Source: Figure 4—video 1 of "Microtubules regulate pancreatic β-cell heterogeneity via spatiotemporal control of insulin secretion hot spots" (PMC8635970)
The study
The authors attach intact mouse pancreatic islets to coverslips coated with vascular extracellular matrix. They film insulin secretion from single β-cells after glucose stimulation and test the role of microtubules, using drugs that depolymerize or stabilize them.

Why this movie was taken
It shows one β-cell cropped from a larger recording of a control (DMSO, microtubules intact) islet in high glucose (20 mM), for comparison with drug-treated cells. The medium contains FluoZin-3, a dye that stays outside cells and becomes fluorescent on binding zinc, which is released together with insulin; a brief bright flash is read as one exocytosis event. Imaging is TIRF, at the cell surface facing the coverslip. Single panel, greyscale; the cell outline is not marked. In the paper's processing each frame has the previous one subtracted, and five frames are merged by maximum projection into each 325 ms slice. The printed clock runs from 00:15 to 03:31 (apparently min:s); the caption gives 15.925–194.675 s, so the end times disagree. Scale bar 2 µm.

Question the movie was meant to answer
Where in the field, and when, do secretion flashes occur in this control cell?

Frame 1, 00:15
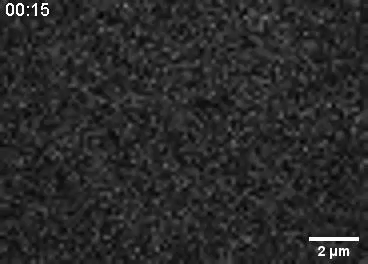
The β-cell is pressed, within its intact islet, against a coverslip coated with vascular matrix, a stand-in for the capillary-facing surface where it would normally release insulin. From other work, glucose entering a β-cell is metabolised to ATP, which closes K-ATP channels; the membrane depolarises, voltage-gated calcium channels open, and calcium drives SNARE-mediated fusion of granules docked at the membrane. Each granule holds insulin crystallised with zinc, so fusion spills both into the narrow space under the cell, where zinc should light up extracellular FluoZin-3 until it diffuses away. Microtubules carry granules through the cytoplasm and are thought to influence how many reach or stay at the membrane. This DMSO-treated cell keeps its microtubules, so it provides the reference pattern of release sites and timing against which drug-treated cells can be judged.

At 00:15 in 20 mM glucose, the cell shows no clear fusion event: FluoZin-3 gives only fine, even speckle, and no spot stands out in the close-up either. Because subtraction removes steady signal, this darkness means no detectable new zinc release in this brief slice. It does not mean granules are absent, and it cannot tell whether calcium entry has begun.

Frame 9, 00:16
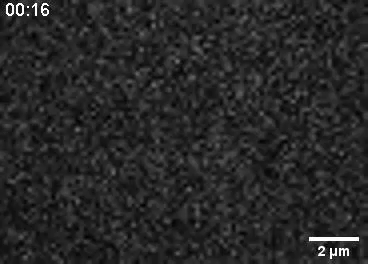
The β-cell releases one burst of zinc, most simply read as a single insulin granule fusing with the matrix-facing membrane. FluoZin-3 lights up abruptly at 00:16, with a compact core about half a micrometre wide inside a fainter, lopsided halo several micrometres across. The core probably marks the fusion site. The halo is far wider than a granule, so it fits zinc spreading through the thin cleft between cell and coverslip, with merged frames adding successive stages of that spread. The lopsidedness may reflect the cleft's shape, although a second granule fusing nearby cannot be excluded.

Within about two slices, roughly 0.65 s, the site is back to background and stays so in the current frame. The burst was therefore brief, but subtraction hides any zinc that lingers without rising, so this does not time its clearance. The site is off-centre in the field, but without a cell outline it cannot be assigned to the cell's edge or interior, and one event cannot show whether release favours this spot.

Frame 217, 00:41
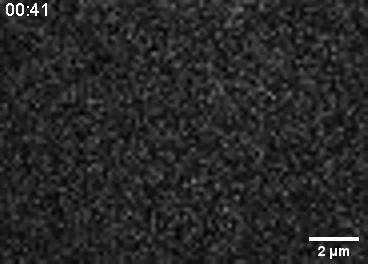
The β-cell, or a neighbour sharing its cleft, fires several separate bursts between 00:16 and 00:41, each fading within about a slice, so granules are probably fusing one by one rather than leaking. At 00:23 FluoZin-3 saturates at the field's margin, with a halo about 7 µm wide reaching 4 µm inward; the fusion site is at or just beyond the crop, so the secreting cell is uncertain. At 00:33 a patch about 2.5 by 2 µm brightens well inside the field. It has no sharp core, as expected if the granule has already emptied and its zinc is still spreading, though fusion above the TIRF layer could look similar.

In the very next slice a smaller spot, under 1 µm across, lights up some 5 µm away. It is too distant and compact to be the same zinc arriving, so a second granule probably fused. At 00:39 a faint half-micrometre spot appears only 0.9 µm from the 00:16 site. It could be a small or partial release, and hints that this patch of membrane can be used again. By 00:41 the cleft is quiet. Nothing here shows what microtubules contribute.

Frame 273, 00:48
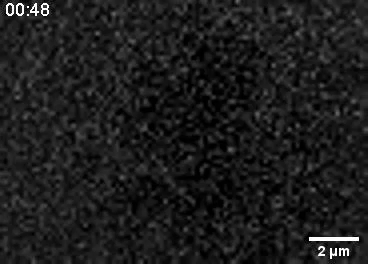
The β-cell releases a very large burst of zinc near mid-field at 00:47, and by 00:48 that zinc is already clearing. FluoZin-3 saturates over several square micrometres, about 5 by 6 µm at half-maximum, with a halo nearly 10 µm across. This is far wider than a granule, so most of the signal must be zinc spreading through the cleft. One granule with much zinc, or several fusing together, could supply it; the elongated core does not separate these.

In the next slice, about 0.3 s later, FluoZin-3 drops below the usual speckle over the same region, most deeply within about 2.5 µm of the burst's centre and shallower farther out. After subtraction, such a dip means fluorescence is falling from frame to frame as the zinc dilutes and leaves the cleft. Its match to the burst in place and time makes a focus or illumination change unlikely.

At 00:42 a faint, diffuse rise at one margin is gone by 00:43. It could be zinc drifting in from a release just outside, and is too weak to count as this cell's secretion.

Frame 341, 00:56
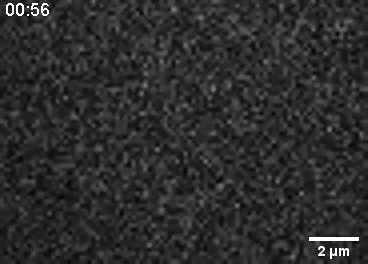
The β-cell stays silent from 00:49 to 00:56, with no focal or spreading FluoZin-3 rise in any slice, and the clearance that followed the 00:47 burst is over. The central region, clearly below the speckle at 00:48, is only slightly below it in the next slice and then matches its surroundings. The measurable loss of zinc from the cleft therefore takes less than about a second, as expected for a small ion diffusing away. In subtracted images this means fluorescence is no longer dropping, not that zinc has returned; a small remainder leaving slowly would be hidden.

High glucose is still present, so the quiet is a pause rather than an end of stimulation. After so large a release the cell may lack fusion-ready granules at this surface, or calcium entry may be between peaks. Neither is measured. The pause covers the whole field, not only the spent site, which fits a cell-wide signal such as calcium somewhat better than local granule loss, but one pause cannot decide.

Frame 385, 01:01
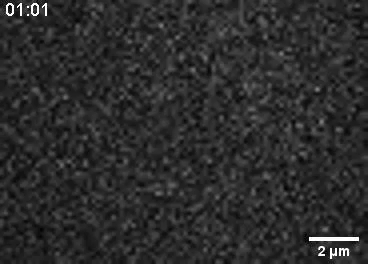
The β-cell, or a neighbour sharing the same cleft, releases another burst of zinc at 01:00, most simply read as an insulin granule fusing. A weak rise about 2 µm wide appears at the field's margin one slice earlier; FluoZin-3 then forms a compact bright core cut off by the margin, with a halo about 8 µm across reaching some 5 µm inward. The weak rise may be the opening moments of the same release, for instance through a narrow pore, or a smaller granule next to it. The core marks the fusion site at or very near the crop's edge, so the secreting cell is not certain.

This site is less than 1 µm from that of the 00:23 margin burst. A spent granule cannot release twice, so a second granule probably fused at nearly the same patch of membrane, although two events could also coincide by chance.

The burst ends a quiet spell of about 12 s. By 01:01 the signal is back to speckle, meaning zinc fluorescence is no longer rising, though some zinc may linger.

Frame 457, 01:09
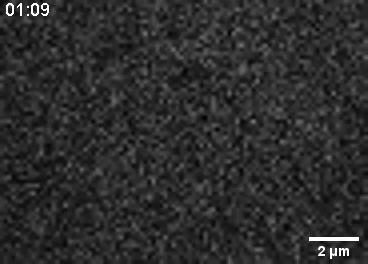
The β-cell fires a volley at 01:05–01:06, three bursts at different sites within about 1.3 s, most simply read as granules fusing in quick succession. FluoZin-3 first lights a core about 2 µm wide. One slice later it saturates an elongated mid-field core 3 µm away, at the same place as the 00:47 burst. Four slices after the first, it saturates a third core about 2.6 µm from the first and nearer one margin. Such clustering fits a shared trigger, perhaps a calcium rise, which is not measured.

In the slice after the mid-field core, FluoZin-3 forms a broad ring, brightest about 2 µm from that core and spreading past 4 µm, with a dark centre. Zinc is probably moving outward there while the centre, already bright or saturated, can no longer rise. The ring holds more signal than the core did, so further release at the same place is possible.

Faint margin rises at 01:08 probably come from outside the field. At 01:09 a fourth, unsaturated burst fires about 1.2 µm from the 00:16 site; by the current frame the cleft is quiet.

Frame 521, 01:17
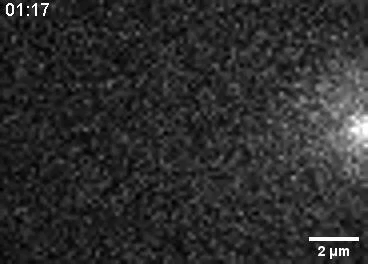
The β-cell secretes again at 01:10, and it or a neighbour sharing its cleft does so at 01:17, each time most simply by fusing a granule with the matrix-facing membrane. At 01:10 FluoZin-3 shows a core about 2 µm wide, well inside the field, with a lopsided halo over 7 µm across. It lies only about 0.9 µm from the 01:06 site, so this stretch of membrane has released twice within about 4 s, probably from two granules.

After some 6 s without a detectable rise, a second burst appears at 01:17. Its saturated core, about 1 by 1.5 µm, is cut off by the field's margin 1.8 µm farther along the same flank, and its halo reaches nearly 4 µm inward. The compact core suggests a fusion site at or just beyond the margin, so the crop leaves the secreting cell uncertain.

Release is thus shifting from mid-field toward this flank rather than stopping after the 01:05 volley. Repeated bursts close together would suit a membrane region where granules dock and fuse preferentially, though a handful of events does not prove one.

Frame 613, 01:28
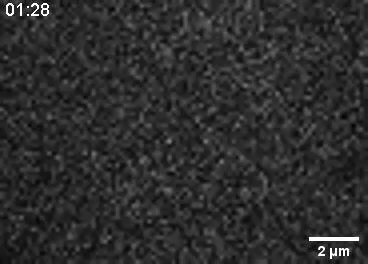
The β-cell, or a neighbour sharing its cleft, fires again at the same flank at 01:18, about a second after the 01:17 burst, so this margin site does not fall silent. In the slice after 01:17, FluoZin-3 there drops below speckle as zinc clears. Three slices after the flash a second, saturated core appears within 1 µm of it and now wholly inside the field, with a halo 6–9 µm across, again followed by a dip. A dip between the flashes argues against one continuous leak. Two granules probably fused next to each other, which needs more than one fusion-ready granule at this patch.

At 01:19 a dimmer rise spreads in from a corner of the field, strongest near the edge. The larger recording places its source about 3 µm beyond the crop, so it is not counted for this part of the cell.

Only a faint margin haze at 01:25 interrupts the next 9 s, and it too comes from a release outside. Without calcium or granule imaging, this quiet cannot be attributed to either.

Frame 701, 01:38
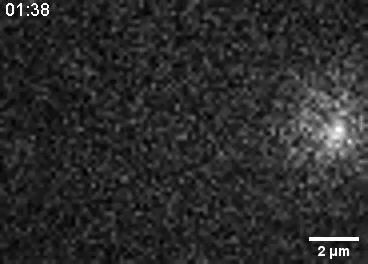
The β-cell releases zinc twice inside the field in this interval, weakly at 01:28 and strongly at 01:38. At 01:28 FluoZin-3 shows a compact spot about 1 µm across for one slice, with almost no halo, over 3 µm from the busy flank. It probably reports a granule with little zinc, a narrow fusion pore, or fusion partly above the TIRF layer. At 01:33 a broader rise, strongest at the adjacent margin and fading within about 2 µm inward, most likely comes from a granule fusing just beyond the crop.

At 01:38 a compact core about 1 µm wide appears inside a halo 4–5 µm across, about 1 µm inside the margin and only 0.7 µm from the 01:18 burst. The same patch of membrane has therefore released again some 20 s later, probably from a different granule. This recurrence, following bursts at 01:06, 01:10, 01:17 and 01:18 along the same flank, begins to favour a preferred release region. Without a cell outline, it could belong to this cell or to its border with a neighbour.

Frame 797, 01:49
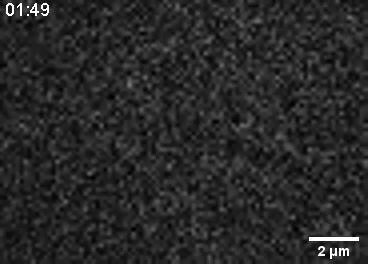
The β-cell, or a neighbour sharing its cleft, does not stay quiet after 01:38: zinc reaches the same flank at 01:40 and a new strong burst fires there at 01:48. The 01:38 site itself is back to speckle in the next slice. At 01:40 FluoZin-3 brightens broadly along some 7 µm of the margin without a core; the larger recording shows a big release centred about 3 µm beyond the crop, so this is zinc arriving from outside. Weak hazes at 01:41 and 01:44 are too diffuse to count.

At 01:48 a broad unsaturated burst, about 2 by 3 µm, lights up at the margin about 1.1 µm from the 01:38 site, with a halo 6 µm long. In the next slice the brightest point lies more than 2 µm farther along the margin. That could be zinc spreading unevenly through the cleft or a second granule fusing beside the first. By 01:49 the cleft is quiet.

Return to this flank after about 10 s supports a preferred release region, while much of the field produces no flash.

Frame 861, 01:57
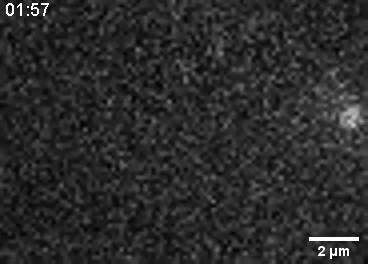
The β-cell, or a neighbour sharing its cleft, releases a modest burst of zinc at 01:57, most simply read as one insulin granule fusing with the matrix-facing membrane. FluoZin-3 brightens in a compact, unsaturated core about 0.9 µm wide, less than 1 µm inside the field's margin, with a faint halo reaching roughly 2 µm, mostly to one side. The site is therefore fairly well located, but the secreting cell is uncertain. The dimmer, smaller signal could mean a granule with less zinc, a narrow fusion pore that lets zinc out slowly, or a slice that caught only the start or end of the burst.

The core falls within about 0.5 µm of the 01:48 burst and within 1 µm of the 01:17 one. A single spent granule cannot account for this, so new granules are probably fusing at the same small stretch of membrane, as expected of a secretion hot spot. From other work, β-cells concentrate fusion at such sites on the capillary face (PMC10250740).

No focal release is detectable in the 8 s or so since 01:49, and the onset takes one slice.

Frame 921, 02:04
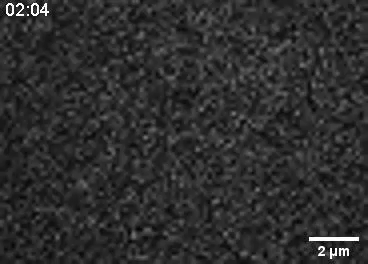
The β-cell releases two small bursts of zinc away from the busy margin, at 01:58 and 02:01. In the slice right after the 01:57 burst, FluoZin-3 at that site is back to speckle while a compact spot about 0.8 by 1 µm lights up 2.7 µm away, inside the field and with little halo. Its sharp edge favours a second granule fusing there over the same zinc drifting across, which would arrive as a haze. Two slices later a diffuse rise, weak and a few micrometres wide, surrounds the second spot. It could be that granule's zinc spreading, or a weak release outside the field or TIRF layer.

At 02:01 another small spot, about 1 µm across with a halo under 2 µm, appears some 3 µm from the 01:58 one. Such dim events may be granules with little zinc or narrow fusion pores.

Both lie well inside the field, which favours this cell as the source and shows that fusion is not confined to the margin. No further release is detectable to 02:04.

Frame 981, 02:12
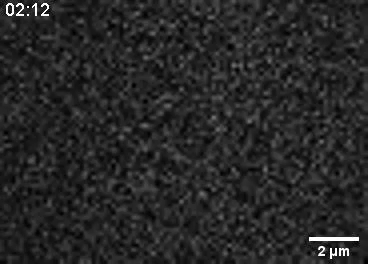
The β-cell, or a neighbour sharing its cleft, releases a little zinc at 02:05 and a large burst follows at 02:11. At 02:05 FluoZin-3 shows a dim spot, under 1 µm across, about 1 µm inside the field for a single slice. It is probably a weak or partly missed fusion, and the same spot is present in the larger recording, so it is not chance speckle.

At 02:11 a bright, broad rise appears at the margin where zinc had entered at 01:33. It spreads almost 7 µm along that margin but only about 2 µm inward, with its brightest part at the very edge. This shape fits a granule fusing at or just beyond the crop, with part of its zinc cloud cut off, so the secreting cell is uncertain. It is gone within a slice, so zinc there stops rising almost at once.

These events show that more than one margin of the field borders active membrane. Secretion therefore continues under sustained glucose, without a detectable steady leak between bursts.

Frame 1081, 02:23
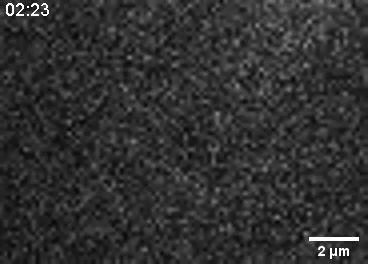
A neighbouring stretch of the islet, in this cell or the next, releases a large burst at 02:17, and its zinc enters a corner of the cleft seen here. FluoZin-3 brightens strongly at that corner, with a halo over 5 µm long. The larger recording places its centre about 3 µm beyond the crop, near the source of the 01:19 rise. This region outside the field has therefore released at least twice, but these events are not counted for the cropped area.

Inside the field the β-cell shows only doubtful signs of fusion. At 02:15 a dim spot, under 1 µm across, stands slightly above the speckle for one slice; with no halo, it could be a weak release or noise. At 02:19 a faint spot touches the margin that brightened at 02:11.

At 02:23 FluoZin-3 rises faintly over several micrometres, strongest at that same margin and fading inward, without a core. This fits zinc spreading from a granule that fused beyond the crop or above the TIRF layer.

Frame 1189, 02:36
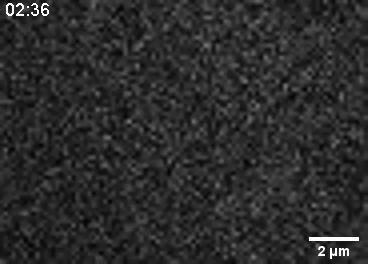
The β-cell and its surroundings fire their second dense volley, with at least four strong bursts from 02:25 to 02:31. At 02:25 FluoZin-3 shows a compact core about 1 µm wide inside the field, only 0.5 µm from the 01:28 spot, while zinc enters from the corner active at 02:17 in the same slice. A dim spot at 02:27 may be a weak release. At 02:29 a saturated burst fires at the margin seen at 02:11. At 02:30 a patch about 3 by 2 µm, with a long skirt to one side, lights up 0.7 µm from the 00:16 site; its grainy centre suggests zinc already spreading.

At 02:31 the busy flank of 01:17–01:57 saturates over several square micrometres, with its centre about half a micrometre beyond the crop. In the next slice the signal there falls below speckle, as expected when released zinc clears.

Earlier sites are reused within a few seconds of one another, which fits a shared trigger, perhaps a calcium rise, acting on several release sites. Calcium is not measured. From about 02:33 to 02:36 no release is detectable.

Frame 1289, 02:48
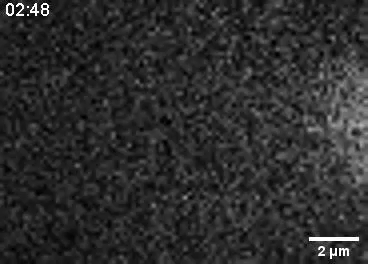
The β-cell is quiet from 02:36 until 02:47, then releases a little zinc, and at 02:48 zinc enters again at its busy flank. At 02:47 FluoZin-3 shows a dim spot about 0.7 µm wide, about 1 µm inside the field, for one slice. Without a halo it is a tentative fusion, perhaps of a granule with little zinc.

Two slices later FluoZin-3 brightens along about 6 µm of the margin, strongest near it and fading within roughly 2–3 µm inward, with no compact core. This is the same flank that fired from 01:17 to 01:57 and at 02:31. The gradient fits the outer part of a zinc cloud whose source lies at or just beyond the crop, although late spread from a fusion nearer the margin, or release above the TIRF layer, could look similar. The rise takes one slice.

The quiet since the 02:31 burst, about 16 s, is the longest gap so far. It follows a volley of large releases, so a temporary shortage of fusion-ready granules or a fall in calcium is plausible; neither is measured.

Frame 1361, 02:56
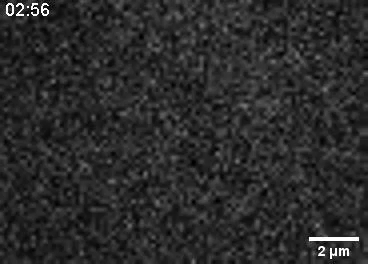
The β-cell shows no detectable new zinc release from 02:49 to 02:56, in any slice, and the zinc that reached its busy flank at 02:48 has stopped building up. FluoZin-3 along that margin is back to speckle in the slice after the rise, so the whole pulse lasts well under a second. Such a short pulse fits a granule emptying once better than a sustained leak from a damaged neighbour. No core or inward-moving front follows, so the source still cannot be placed or assigned to this cell.

The last strong burst was at 02:31, some 25 s ago, and only a dim spot and the coreless margin rise have come since. Secretion is therefore sparser than in the volley at 02:25–02:31, but a pause after a volley was also seen from 00:48 to 01:00, when bursts then resumed. Calcium may be between peaks or few granules may be fusion-ready at this surface; neither is measured, so this does not show run-down.

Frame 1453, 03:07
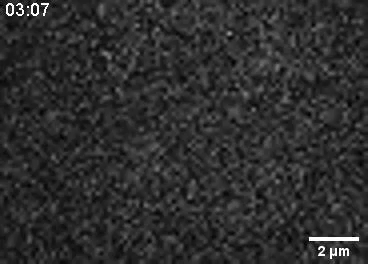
The β-cell, or a neighbour sharing its cleft, releases a large burst of zinc at 03:00 and another at 03:06. At 03:00 FluoZin-3 brightens over about 4 by 5 µm, with a halo extending 8 µm or more, centred about 1 µm inside the busy flank and 0.5 µm from the 01:38 site. In the next slice the signal falls below speckle over the same area, so the released zinc is already clearing. The dip's match to the burst rules against a focus shift. A weak spot there at 03:02 is too faint to count.

At 03:06 a saturated core about 2.5 µm wide fires well inside the field, within about 0.5 µm of the 01:10 site, with a halo 6–7 µm across. This position favours this cell as the source. One slice later zinc enters from another margin; the larger recording places that release about 1 µm beyond the crop.

The quiet since 02:48 was thus a pause of about 12 s. Return to sites used one to two minutes earlier strengthens the reading that release regions persist, probably refilled by new granules. By 03:07 nothing is rising.

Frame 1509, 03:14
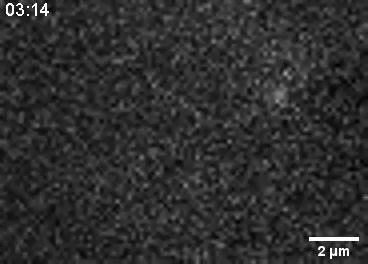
The β-cell, or a neighbour sharing its cleft, releases one of the largest bursts of the recording at 03:14, again at the busy flank. One slice earlier, at 03:13, a small FluoZin-3 rise about 1 µm long touches the margin within 0.2 µm of where the 01:17 burst did. Then signal saturates over about 4 by 6 µm inside the field. The larger recording places the centre of this cloud 1–2 µm beyond the crop, so the secreting cell is uncertain. The small rise may be the first opening of the same release or a separate granule.

In the following slice FluoZin-3 near the margin is no longer rising, while a faint haze persists 3–4 µm inward, as expected of zinc spreading outward. A dim spot about 0.6 µm wide lies within that haze. It could be a small granule fusing there, but uneven spread of the large burst explains the haze and perhaps the spot.

At 03:10 another dim spot, under 1 µm wide, appears deep in the field for one slice; without a halo it is only a tentative fusion.

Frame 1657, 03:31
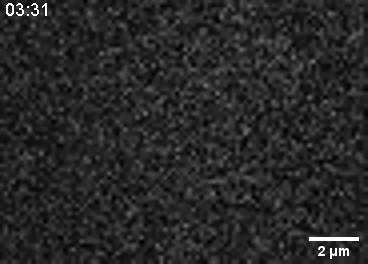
The β-cell is quiet after the 03:14 burst for about 17 s, the longest gap in the movie, and then gives a small flash at 03:31. FluoZin-3 forms a compact spot about half a micrometre wide for one slice, 2 µm inside the busy flank and without a clear halo; it is gone by the last frame. It is probably a weak granule release, though so sharp a spot could also be noise. A fainter patch at 03:18 is too weak to count.

Over the whole movie, control secretion appears as brief, separate bursts, most lasting about one slice, grouped into busy spells around 01:05–01:19 and 02:25–02:31. Every flash that can be placed lies in one half of the field. Within it, the same flank fires again and again from 01:06 to 03:14, and several other sites fire at least twice, so release looks clustered rather than scattered. Large bursts at 03:00, 03:06 and 03:14 argue against run-down. Without a cell outline, some flank bursts may belong to a neighbour, and what microtubules contribute can only be judged against drug-treated cells.

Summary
The β-cell converts high glucose into brief, separate releases of insulin. From other work, glucose metabolism closes K-ATP channels, the membrane depolarises, calcium enters, and granules fuse, spilling zinc with insulin. Here extracellular FluoZin-3 reports that zinc in the cleft beneath the cell.

About 50 of some 550 slices carry a detectable rise, and about 30 flashes can be placed in or at the edge of the field. Most last one slice (about 0.3 s), with a core inside a wider halo of spreading zinc. The largest, at 00:47, 01:05, 02:31, 03:00 and 03:14, saturate or cover several micrometres. The 00:47, 02:31 and 03:00 bursts are followed one slice later by a dark dip in the same place, so zinc clears within about a second; at 01:05 a ring of rising signal follows. Bursts group into busy spells (01:05–01:19, 02:25–02:31) separated by quiet of up to about 17 s, without sustained leakage. Large bursts at 03:00, 03:06 and 03:14 argue against run-down. Calcium and granule supply were not measured.

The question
The movie answers it well for place. All flashes that can be placed lie in one half of the field; the other half receives only spreading zinc and doubtful faint spots. One flank fires most, with eight flashes within about 1 µm of one point (01:06, 01:17, 01:18, 01:38, 01:48, 01:57, 03:00, 03:13), plus the 02:31 and 03:14 bursts centred just beyond the crop. Other sites recur within about 1 µm: mid-field (00:47, 01:05), the 00:16 site (00:39 weakly, 02:30), a second margin (00:23, 01:00), and small flashes at 01:28 and 02:25. This fits secretion hot spots, which other work describes at the vascular face of β-cells (PMC10250740). Clustering beyond the active half being favoured is only modestly above chance with so few events.

Timing is irregular. The printed clock gives about 0.355 s per slice, whereas matching flashes in the larger recording follow 0.325 s and agree with the caption, so printed intervals are probably about 9% too long. With no cell outline, flank bursts may belong to a neighbour, and activity continues beyond the crop. In other work, depolymerising microtubules increases the number of active hot spots and, by inference, the granules released at each (PMC9305484); this control alone cannot test that.

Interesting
1. The same patches fire repeatedly, seconds to two minutes apart. Each probably holds several fusion-ready granules or is refilled. The recurrence is fairly certain, its cause is not. Imaging labelled granules and a scaffold such as ELKS or liprin beneath FluoZin-3 flashes could test it.

2. Bursts at separate sites group in time, as at 01:05–01:06 (three within about 1.3 s) and 02:25–02:31. A shared calcium rise may trigger them. Confidence is moderate for the grouping, low for the cause. Simultaneous calcium imaging could test it.

3. After the 01:05 core, a ring brightest about 2 µm out follows within one slice, and many halos are lopsided. Zinc, and perhaps insulin, may be slowed and channelled by the cleft or matrix. The spread is clear; detector saturation and a second fusion complicate the ring. Faster, unsubtracted, unsaturated imaging or local zinc uncaging could separate these.

